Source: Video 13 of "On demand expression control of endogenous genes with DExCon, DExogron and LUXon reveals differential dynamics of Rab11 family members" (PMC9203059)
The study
The authors use CRISPR to insert a doxycycline-responsive promoter (TRE3GS) plus a fluorescent protein at the start of endogenous Rab11-family genes, which encode small GTPases of recycling endosomes. The design (DExCon) is meant to block the gene's own expression and allow the tagged protein to be switched on with doxycycline.

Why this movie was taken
It compares expression over time in two double knock-in lines of A2780 human ovarian cancer cells. Left panel: mNeonGreen-Rab11a (green) and mCherry-Rab11b (red). Right panel: the two alleles of the same gene tagged differently, mNeonGreen-Rab11b (green) and mCherry-Rab11b (red). Both panels are green/red merges. Doxycycline (250 ng/ml) is added at time 0 to both. Incucyte S3, 20x, 96-well plate, one image every 30 min for 49 h; the clock in each panel shows days, hours and minutes. Each field is labelled 0.57 mm², with a scale bar at lower left.

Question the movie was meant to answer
How do the green and red signals change over time after doxycycline, and how do the two lines compare?

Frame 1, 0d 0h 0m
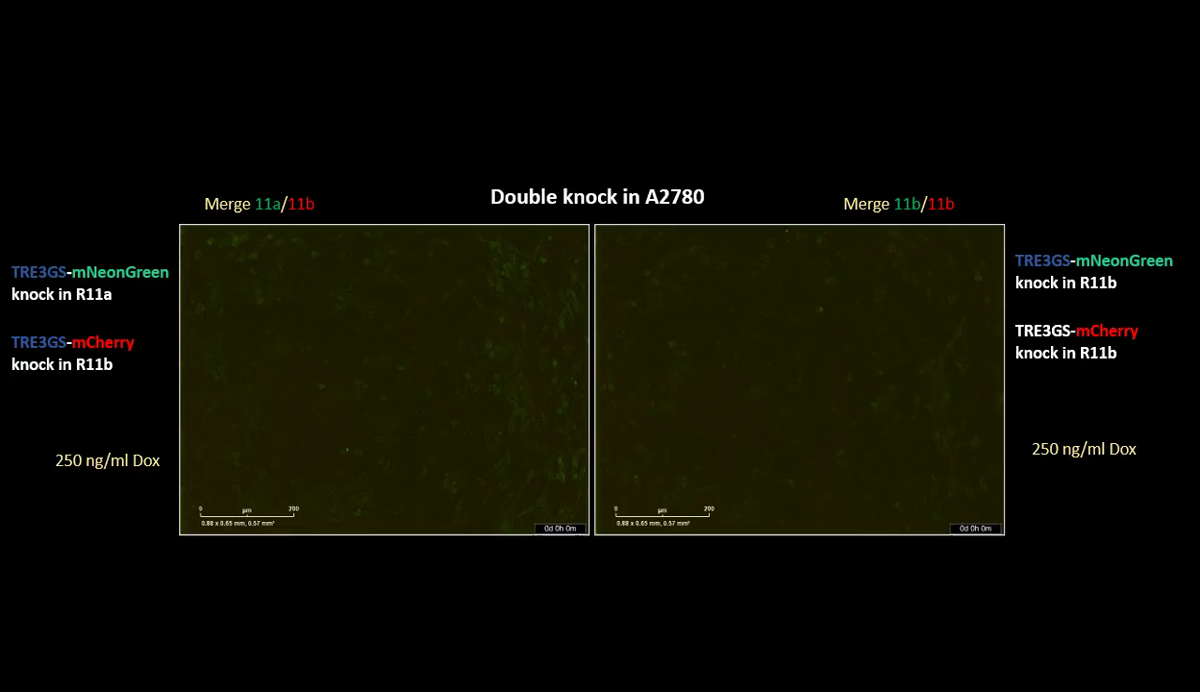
Rab11a and Rab11b are closely related small GTPases that, when GTP-bound, recruit effectors to recycling endosomes, helping return internalised receptors such as integrins and transferrin receptor to the plasma membrane. In these A2780 cells, the inserted TRE3GS cassette is designed to interrupt native expression and place the endogenous coding sequence under doxycycline control. In Tet-On systems generally, doxycycline lets a transactivator (rtTA) bind the TRE promoter; transcription, translation and fluorophore maturation must follow before signal appears, so a lag is expected. One line reports two paralogues, mNeonGreen-Rab11a and mCherry-Rab11b. The other reports two alleles of Rab11b, asking whether copies of one gene under the same promoter switch on together. The fluorophores differ in brightness and maturation, so their raw intensities are not direct measures of relative protein amount.

At doxycycline addition both lines are essentially off: cells barely rise above background, and mCherry is hardly detectable. Faint mNeonGreen-channel signal outlines scattered cells, somewhat more in the Rab11a/Rab11b line, especially toward one side of its field. This is probably autofluorescence or uneven background, though slight promoter leak is possible. The dark state fits a tightly silent promoter, but cannot show that untagged Rab11 is absent, since that protein would be invisible here.

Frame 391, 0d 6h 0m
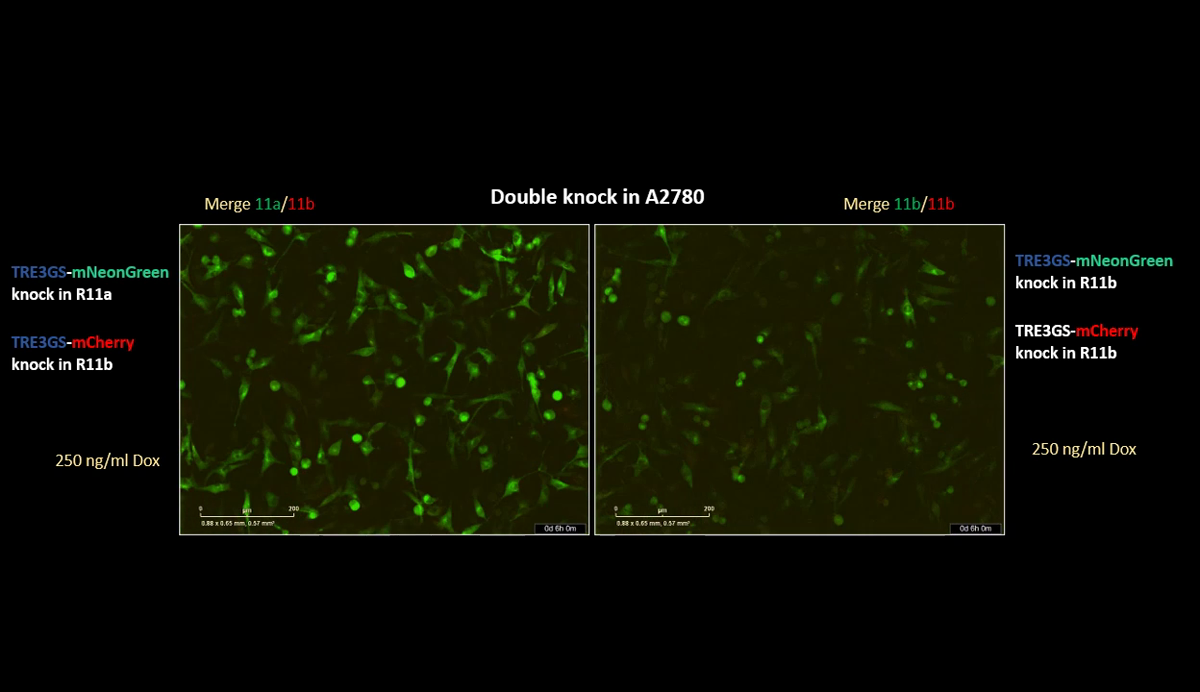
Doxycycline has switched the TRE3GS alleles on. Both lines stay dark for about 2 h, the lag expected for transcription, translation and fluorophore maturation. A few Rab11a/Rab11b cells show mNeonGreen at 3 h, and many cells follow by 4 h and brighten steeply to 6 h. The faint time-zero signal had faded by 1-2 h, favouring background over promoter leak.

mNeonGreen-Rab11b rises more slowly and stays dimmer than mNeonGreen-Rab11a. Because the fluorophore is the same, the cause is probably locus output, protein stability or transactivator level in each line. mCherry is barely detectable in either line, even though in the Rab11b/Rab11b line both tags sit on the same gene. mCherry's lower brightness and slower maturation probably contribute, so this does not show that its allele is silent.

Cells vary in brightness, though rounded cells look brighter partly because they are thicker. Some show a juxtanuclear concentration over diffuse signal, consistent with Rab11 on pericentriolar recycling endosomes, which 20x cannot confirm.

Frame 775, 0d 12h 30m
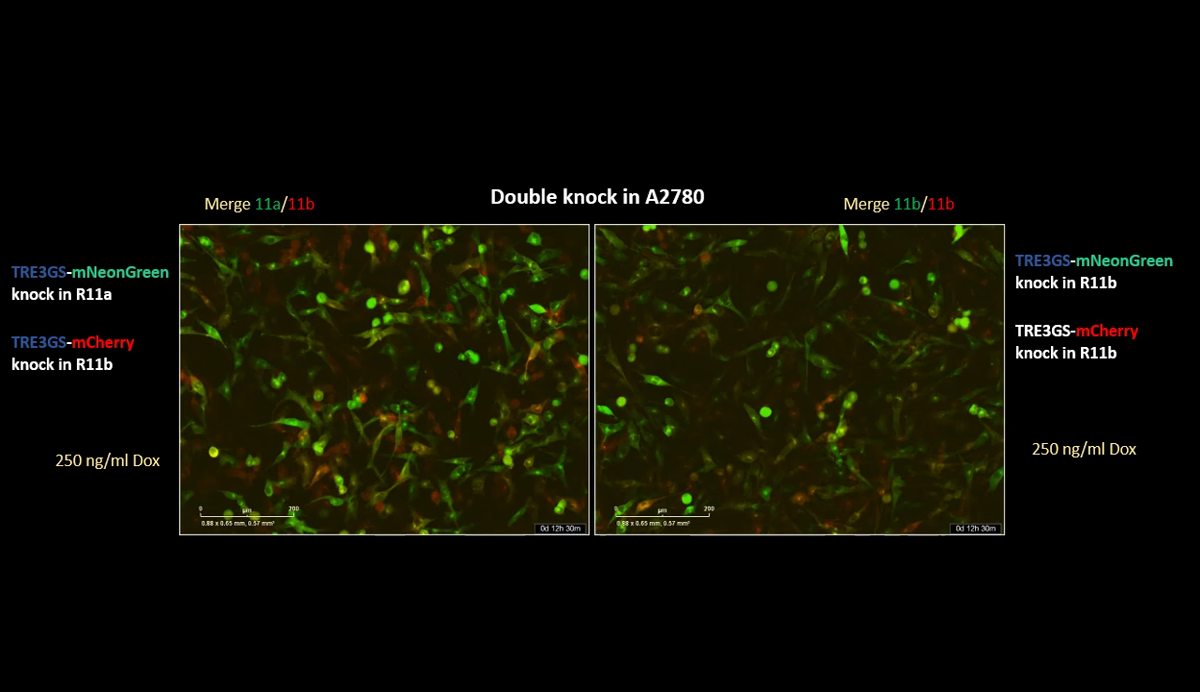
The mCherry-Rab11b alleles now show themselves in both lines, so their darkness at 6 h was not a failed knock-in. Isolated mCherry-rich cells appear by about 7-7.5 h in the Rab11a/Rab11b line and only become common near 10 h in the Rab11b/Rab11b line; by 12.5 h they cover roughly 16% and 7% of the two fields. In yeast the maturation half-times are about 12 min for mNeonGreen and 52 min for mCherry [PMC8938947], so maturation alone is too short for a lag of several hours. mCherry's lower brightness probably adds to it, because more protein must build up before cells stand out.

mNeonGreen-Rab11b keeps brightening to about 8 h, after which both lines level off at the same brightness. The levelling is abrupt and pins the brightest cells at one value, as automatic display scaling would, so it does not show that synthesis has reached balance or that Rab11b has truly caught up with Rab11a.

The ratio differs between neighbours: some cells are mainly mNeonGreen, some carry both tags, and a few are mainly mCherry. Fluorophore properties shared by all cells cannot produce this mosaic. The two tagged loci or alleles probably fire partly independently within a cell, or the population includes cells with only one functional knock-in; the merge cannot separate these.

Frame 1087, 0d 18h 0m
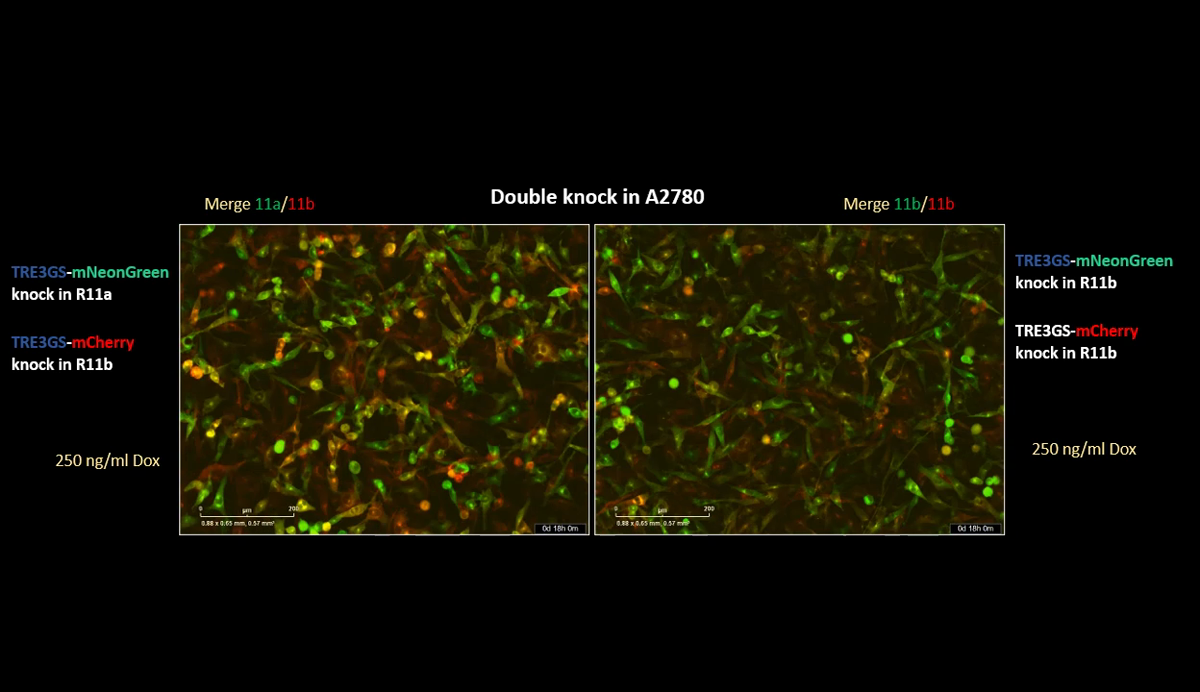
MCherry-Rab11b keeps accumulating, at least doubling above background in both lines between 12.5 and 18 h. The Rab11a/Rab11b population therefore shifts steadily from mainly mNeonGreen toward cells carrying both tags. The rise is gradual and lasts longer than fluorophore maturation alone should require. Continued synthesis of a slowly turned-over fusion is a likely contributor. Whether mNeonGreen-Rab11a is still rising cannot be told, because its brightest cells already sit at the top of the display.

The Rab11b/Rab11b line starts lower and remains mostly mNeonGreen. Because mCherry-Rab11b is the same fusion in both lines, maturation cannot explain this gap. Display scaling is an unlikely cause: mCherry reaches the top of the display range at about 15 h only in the Rab11a/Rab11b line, so scaling would understate its lead. Transactivator level or the share of cells with a working mCherry allele could explain it.

Predominantly mCherry or mNeonGreen cells persist beside double-positive ones. With mNeonGreen long since risen, a simple delay is now less likely for mCherry-dominant cells, favouring an absent, silent or weak allele. Adjacent rounded cells often share a similar ratio, probably as daughters inheriting the same protein pool. Spread cells still show a juxtanuclear focus, consistent with recycling endosomes.

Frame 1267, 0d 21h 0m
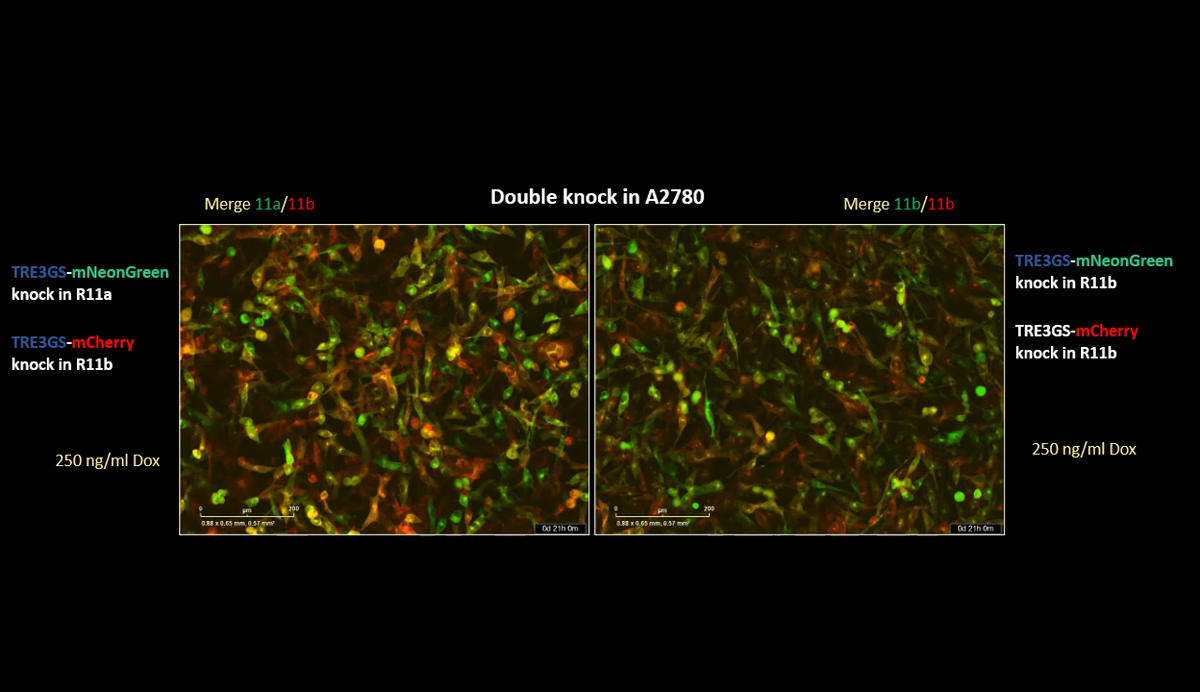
Both lines keep accumulating mCherry-Rab11b at a similar relative pace, with the mCherry signal above background rising by a little over a third in 3 h. In the Rab11b/Rab11b line more cells now carry both tags or mainly mCherry by 21 h, although mNeonGreen still dominates. Its weak mCherry at 18 h was therefore at least partly a delay, not simply a lack of working alleles. Because both tags there mark the same protein, this drift cannot come from a Rab11a/Rab11b difference. Allele output probably contributes, as may mCherry's known persistence in lysosomes [PMC3931630], which can let its signal outlast the fusion.

Cells continue dividing while expressing the fusions. In the Rab11a/Rab11b line, rounded mNeonGreen-rich, mCherry-rich and double-positive cells each appear to split into paired daughters with the mother's ratio, and one mNeonGreen-rich pair keeps it from 18.5 h through 21 h. This supports the earlier inheritance explanation for matched neighbours. Division shares the existing protein between daughters, while growth dilutes it, so a sustained signal requires continued synthesis.

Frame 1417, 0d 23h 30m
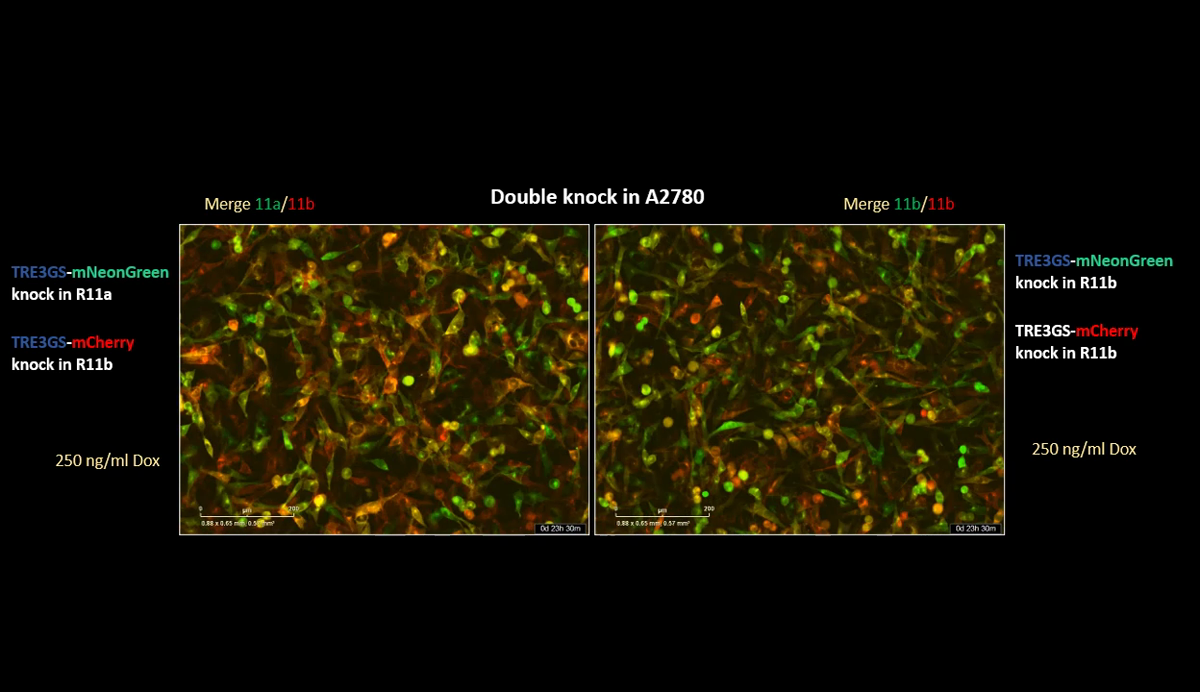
The Rab11a/Rab11b mix changes little, while the Rab11b/Rab11b line is still gaining mCherry-Rab11b. In the latter, more cells now carry both tags or mainly mCherry, although many spread cells remain mNeonGreen-rich. Continued synthesis of a long-lived fusion probably drives this slow rise. Rounding concentrates signal in a thicker cell, so rounded cells exaggerate it. The steadiness of the Rab11a/Rab11b mix does not prove balance, because both its tags now reach the top of an apparently self-adjusting display.

Division continues without resetting the ratio. An mNeonGreen-rich Rab11a/Rab11b cell rounds by 22.5 h and is a matched pair by 23 h, still paired at 23.5 h. A nearby mCherry-rich cell rounds, then becomes angular again without an obvious split, so rounding alone does not prove mitosis.

One large double-positive cell holds several dark compartments within bright cytoplasm. These are probably multiple nuclei or nuclear lobes, from which Rab11 is excluded, as failed cytokinesis can produce; vacuoles are possible. It was already large and multi-compartmented by about 16 h, so it did not arise during this interval and the movie does not link its state to Rab11 induction.

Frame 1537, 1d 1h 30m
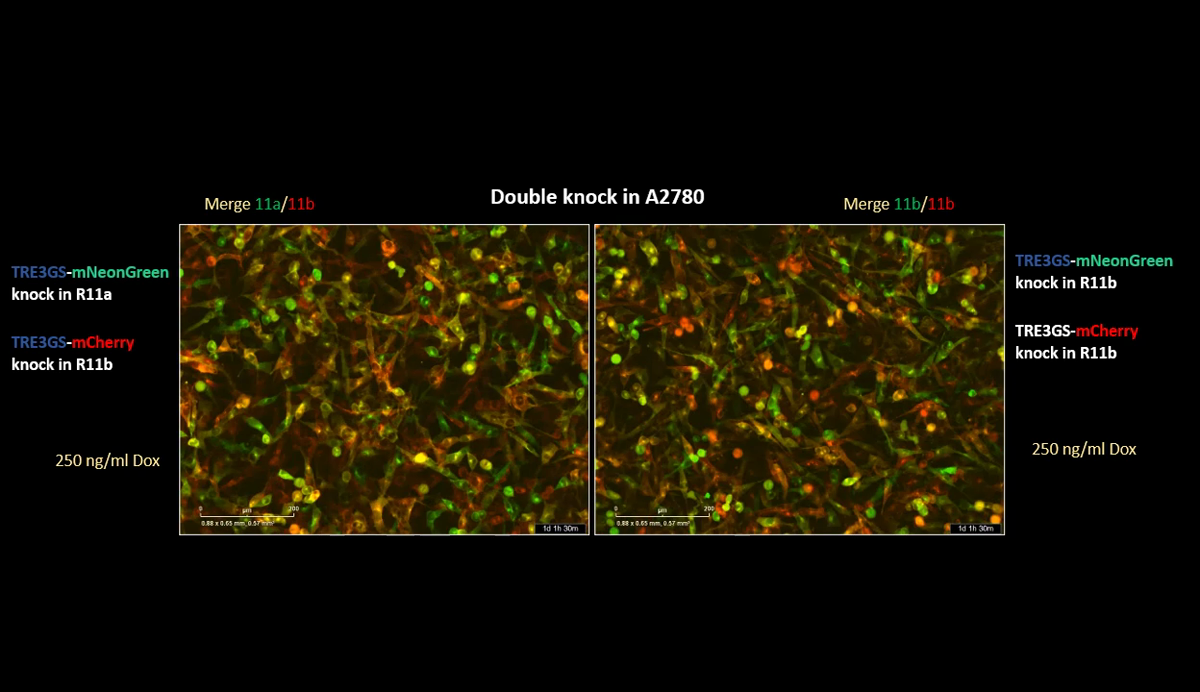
The Rab11b/Rab11b line is still gaining mCherry-Rab11b. Over these 2 h its overall mCherry-to-mNeonGreen signal rises by about 15%, and dimmer spread cells shift almost as much, so rounding cannot explain it. Continued synthesis of a long-lived fusion, or stronger output from the mCherry allele, would fit. The Rab11a/Rab11b line holds its mix of ratios.

Division is the clearest event in single cells, and one mNeonGreen-rich Rab11b/Rab11b cell shows its full course. It is spread and elongated at 23.5 h, pulls in its processes by 24 h, is a smooth sphere at 24.5 h and is two touching daughters at 25 h, still matched at 25.5 h. A neighbouring mCherry-rich sphere also appears to become a pair by 25 h. Ratio inheritance, seen earlier in the other line, therefore holds when both tags mark Rab11b.

The sphere is evenly bright, without a dark nucleus or juxtanuclear focus. This fits nuclear envelope breakdown and dispersal of recycling endosomes, though thickness and 20x blur could hide both. Rab11 supports abscission in other cells [PMC3310825], but these daughters' final separation is not resolved.

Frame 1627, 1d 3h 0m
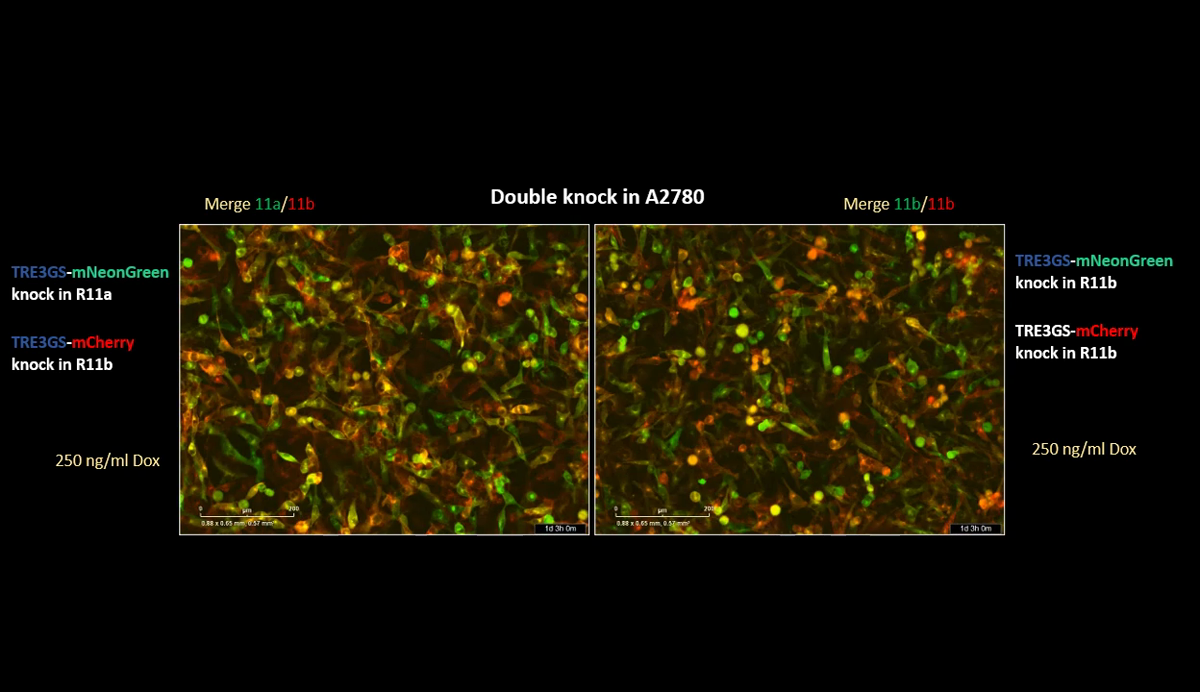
Neither line shows a clear expression shift over these 90 min. That does not show that synthesis now balances turnover and dilution, because the interval is short and a self-adjusting display would hide a parallel rise in both tags.

The local changes come mainly from rounding, division and loosely attached cells moving about. In the Rab11b/Rab11b line, the mNeonGreen-rich daughters of the 25 h division leave their place after 26 h. A compact, bumpy body of the same ratio appears tens of micrometres away at 26.5 h and is again two matched cells at 27 h. This is probably the same pair drifting while weakly attached and briefly seen end-on, not a second division. A double-positive sphere at 26 h is a touching pair by 26.5 h, consistent with mitosis. An irregular mCherry-rich mass resolves into two rounded bodies by 27 h, and crowding leaves open whether it divided or neighbours simply rounded and separated.

Nearby, an mNeonGreen-rich spread cell narrows into a tapered spindle by 26 h and stays elongated, suggesting remodelled adhesion and polarity rather than mitosis. Nothing here ties that movement to Rab11 induction.

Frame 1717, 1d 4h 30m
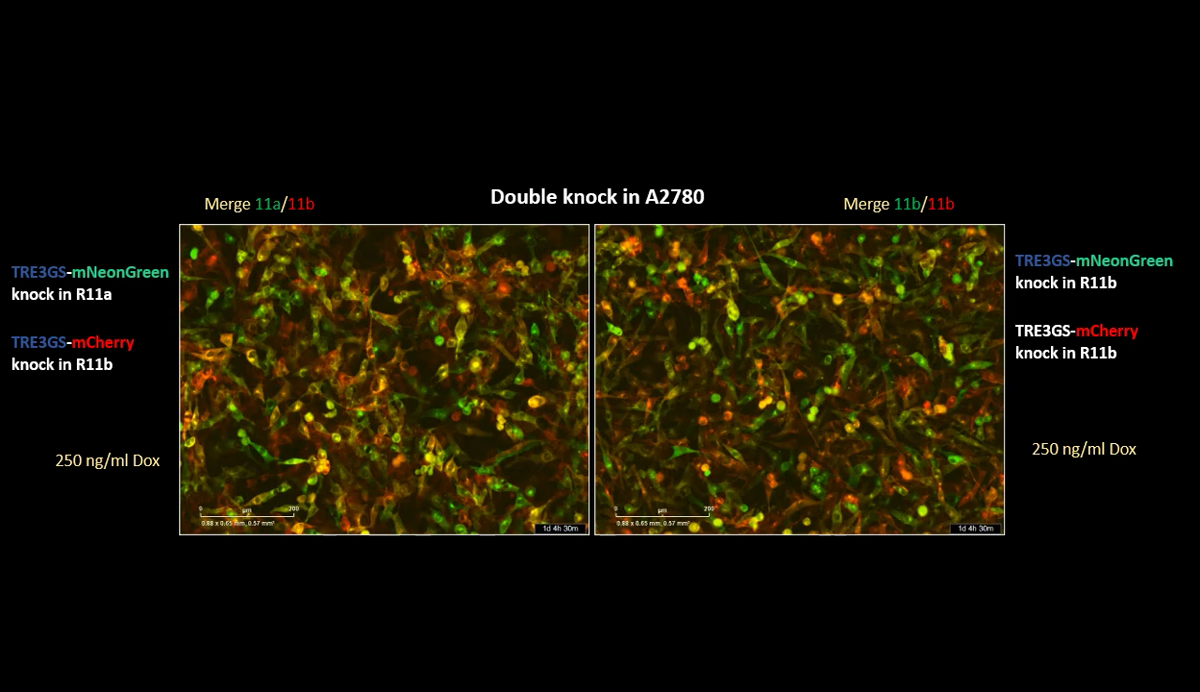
Neither the Rab11a/Rab11b mix nor the Rab11b/Rab11b line shifts beyond the brightness swings that rounding cells produce. Meanwhile, the population keeps dividing.

In the Rab11b/Rab11b line, an mNeonGreen-rich tapered cell is apparently replaced by a smooth sphere at 27.5 h, still round at 28 h and two touching, matched bodies by 28.5 h. Elongation can therefore directly precede mitotic rounding. Nearby, a broad mCherry-rich cell pulls in by 27.5 h, becomes a sphere at 28 h and is lobed or paired by 28.5 h. This fits actomyosin-driven mitotic rounding, then division of the existing Rab11b pool, although the second split is unresolved. High expression of either tag therefore does not visibly prevent mitotic entry.

The mNeonGreen-rich spindle described earlier is gone by 27.5 h, when two rounded bodies lie where a single rounded neighbour sat beside it at 27 h. Either the spindle rounded up, which would make my preference for adhesion remodelling premature, or the neighbour divided and the spindle moved away. Crowding and 30-min sampling cannot separate these.

